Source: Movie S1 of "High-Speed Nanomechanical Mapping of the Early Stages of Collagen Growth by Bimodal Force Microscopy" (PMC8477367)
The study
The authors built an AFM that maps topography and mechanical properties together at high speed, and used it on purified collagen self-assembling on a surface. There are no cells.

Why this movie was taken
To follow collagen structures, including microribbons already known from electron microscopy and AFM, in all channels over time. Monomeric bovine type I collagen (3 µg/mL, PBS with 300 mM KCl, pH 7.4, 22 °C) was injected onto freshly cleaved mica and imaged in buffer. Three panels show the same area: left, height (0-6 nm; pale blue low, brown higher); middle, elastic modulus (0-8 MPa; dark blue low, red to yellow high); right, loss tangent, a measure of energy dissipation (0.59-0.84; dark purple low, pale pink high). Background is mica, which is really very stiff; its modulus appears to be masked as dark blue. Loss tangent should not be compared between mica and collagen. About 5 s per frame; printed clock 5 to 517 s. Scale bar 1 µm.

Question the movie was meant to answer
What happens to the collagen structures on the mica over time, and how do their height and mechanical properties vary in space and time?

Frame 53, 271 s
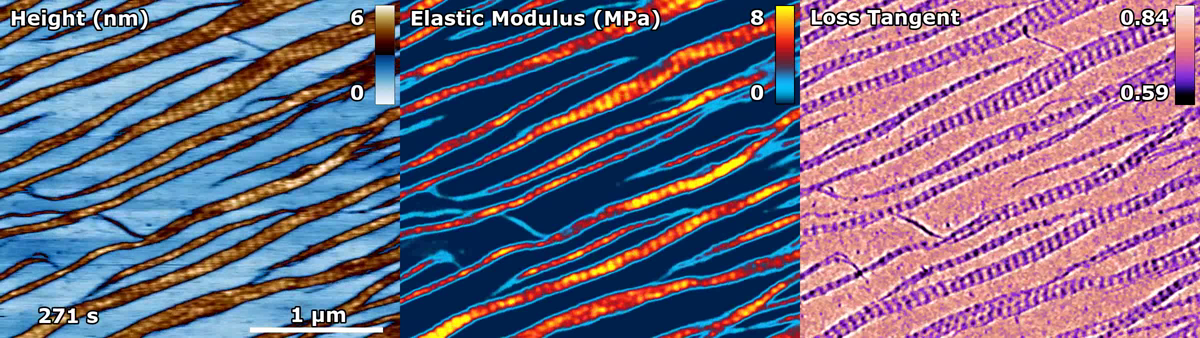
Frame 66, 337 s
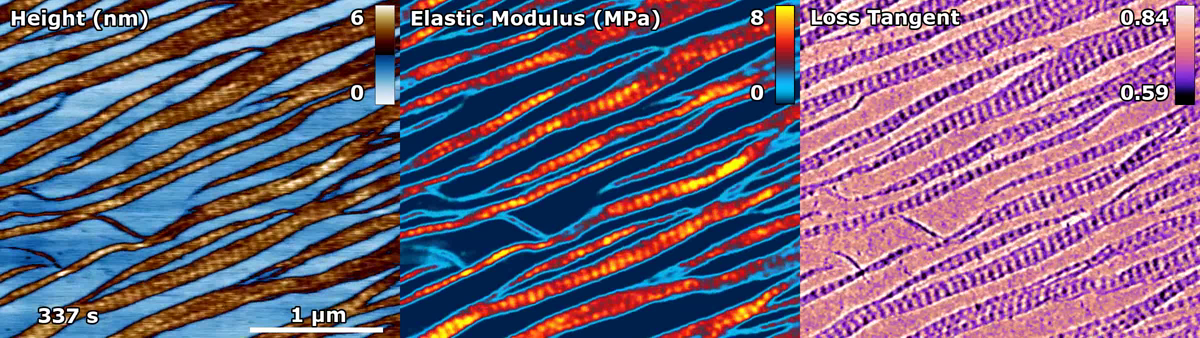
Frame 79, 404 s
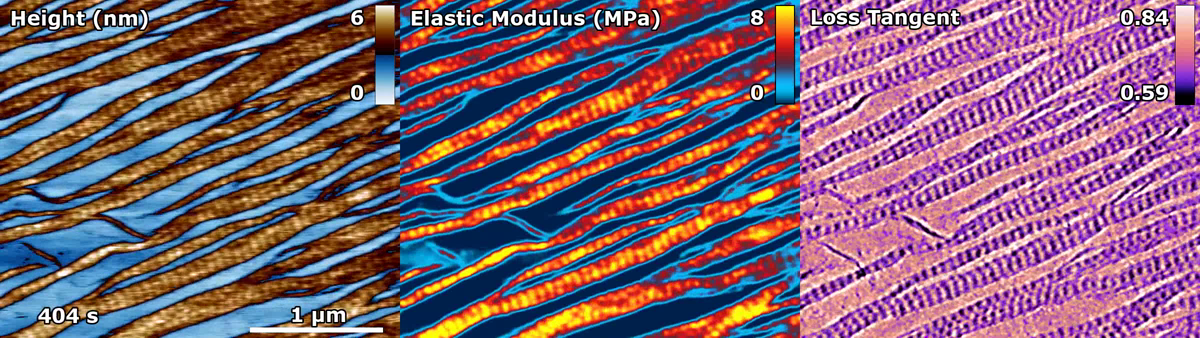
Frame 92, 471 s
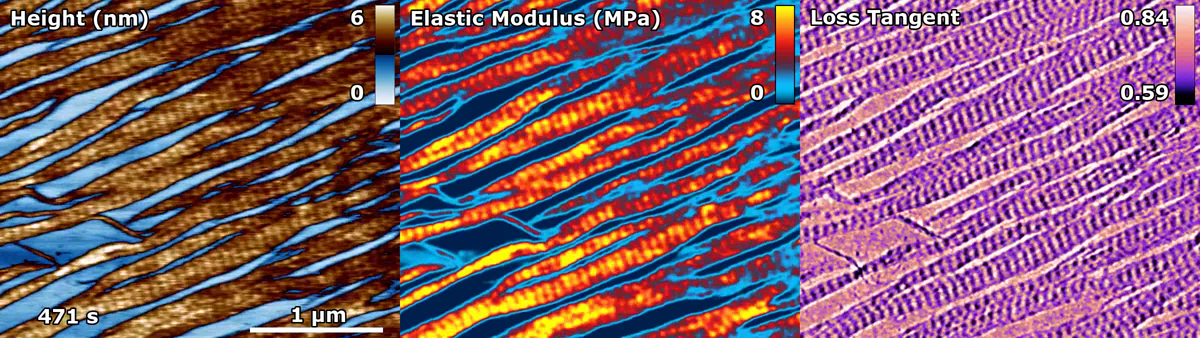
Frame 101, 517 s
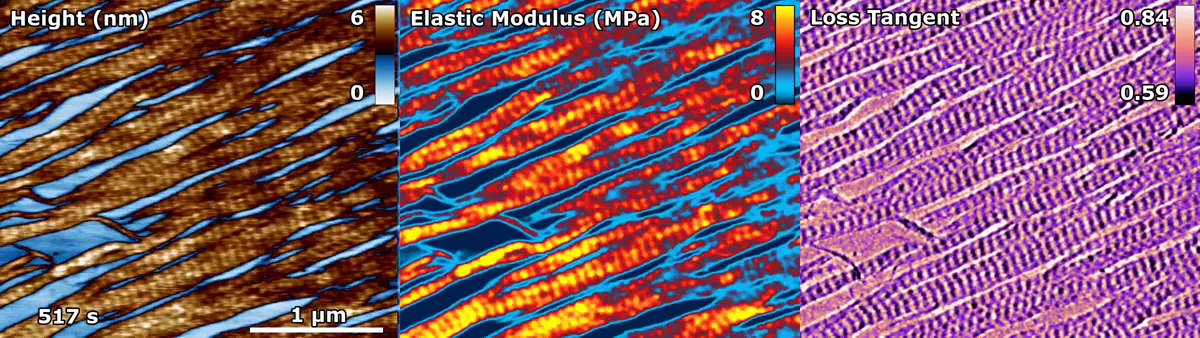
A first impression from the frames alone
Merging softens ribbons that were already stiff. Seen: at 424 s both ribbons have beaded stiff cores separated by a slit. A soft spot appears in the slit by 440 s, becomes a broad soft patch by 455 s, and by 471 s the formerly stiff core of the backward-growing ribbon beside the patch is patchy and soft. It only partly recovers by 517 s. The merge just above behaves differently, its seam quickly becoming beaded and stiff. Inference: bridging can loosen existing packing, perhaps when the two ribbons meet with mismatched stagger or opposite molecular polarity. This adds a second outcome to the bridge-first, pack-later sequence in the notes.

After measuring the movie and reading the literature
Late softening tracks thinning; merging's role unclear
Where two collagen ribbons join late in the movie, mainly the lower one reads softer, but all 30 clearly softened patches in the field also got thinner and all lie in its right half, so merging may contribute there but loosened packing is not shown.

Two tests this claim needs could not be made: separating true modulus from its thickness correction, which requires the raw signals, and reading molecular polarity. There is also no independent movie, since the height-only one is a crop of this one. The cause is therefore inferred throughout.

Seen: after about 424 s a slit between two neighbouring collagen ribbons fills with low collagen. Its height rises from 2.0 to 3.7 nm and its modulus from 0.65 to 2.8 MPa, then stalls. Since the slit began as mica, a soft seam is new material, not softened ribbon. The backward-growing ribbon beside it shows no net loss (4.67 to 4.58 MPa) and loses 13% farther right. The lower ribbon is the one that loses stiffness, 5.64 to 3.83 MPa, without recovery. Its worst block is the most softened of 129 and exceeds three earlier intervals.

Counted over the field, 30 of 129 blocks lose more than 0.5 MPa. All 30 lie in the right half and all 30 lose height. Modulus change follows height change with a power near 2.8 and r2 of 0.90. The paper's correction for the mica beneath contains thickness; with indentation assumed at 1 nm, it alone gives a power of about 2.4. The reported softening is thus not independent of thinning. The thinning exceeds the 0.10-0.19 nm fall of the mica and is probably partly real.

Does merging matter? The counts cut both ways. On the right, 19 of 31 merge-rich blocks soften against 5 of 20 merge-poor ones, and 10 of the 11 strongest losses are merge-rich. On the left, none of 27 merge-rich blocks softens. So merging is not sufficient, and some softening occurs without it. Adjusting for height removes its effect, but merging could act through thinning, so that adjustment does not clear it. A position-dependent instrument effect also stays open.

Loosened packing is the least supported part. Band contrast in the loss tangent hardly changes in the lower ribbon (0.057 to 0.056) or in 16 softened blocks (0.045 to 0.043). Band offsets were measured, but not before contact along the stiff merge on the left, so mismatch is untested. The height law is also imperfect: two core stretches do not obey it, and the seam reads below it and the left merge above it.

Fig. 1a shows the soft areas without comment. The nearest other paper opened, PMC4931465, describes lateral addition and rearrangement in microribbons without mechanics. What is left is a modest, height-linked late change in one movie.

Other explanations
1. Merging itself thins or softens ribbons already packed (about 25%).
For: right-half counts above (mean dE -0.63 against -0.24 MPa, Mann-Whitney p=0.01; height -0.24 against -0.13 nm, p=0.03). Blocks overlap in time and space, so these p values are optimistic.
Against: 0 of 27 merge-rich blocks on the left soften; 5 of 20 merge-poor blocks on the right do; the most softened block has little newly closed gap within 10 px (0.16); after height is removed the right-half merge trend is not significant (rho -0.16, p=0.21). Loosened packing specifically has no support in band contrast.

2. Stagger or polarity mismatch (about 5%, essentially untested). U-L offset was about -40 to -70 degrees before contact and -30 to -50 after. The N0-N1 pair had +40 to +90, measured at x 190-228 and not over its stiff stretch, which was already joined. Polarity was not measured.

3. Levelling or baseline artefact alone (about 5%). Mica drops equally left and right, while modulus changes differ.

4. Tip or gain change, or position-dependent crosstalk (about 5%). Left and right move oppositely in the same frames, against a global change. The sharp left-right split (30 of 30 on the right) keeps a position-dependent instrument effect open. Trace and retrace were averaged.

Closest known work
PMC8477367 (source, opened): same data; reports merging, D-band alignment and stiffening with stage. No late thinning or softening is described.

PMC4931465 (opened by passages): HS-AFM of about 3 nm collagen microribbons on mica; lateral microfibril addition and rearrangement within ribbons. Topography only, rat-tail collagen, no modulus.

PMC8999528 (search result only, a check, not opened): contact models for collagen fibril indentation.

Left as new: a late height-linked fall in reported modulus in 30 of 129 blocks of one movie. Seven searches returned no report of softening on lateral fusion.

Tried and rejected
- Merge proximity as a field-wide predictor: R2 0.003; but it is enriched on the right half, so it was kept as a rival.
- Right-hand levelling tilt: an early loose mica reading suggested it; persistent mica falls equally on both sides.
- Band offset: inconclusive.
- S3 as replicate: a crop of S1.
- A check failed on syntax and was rerun as a check.

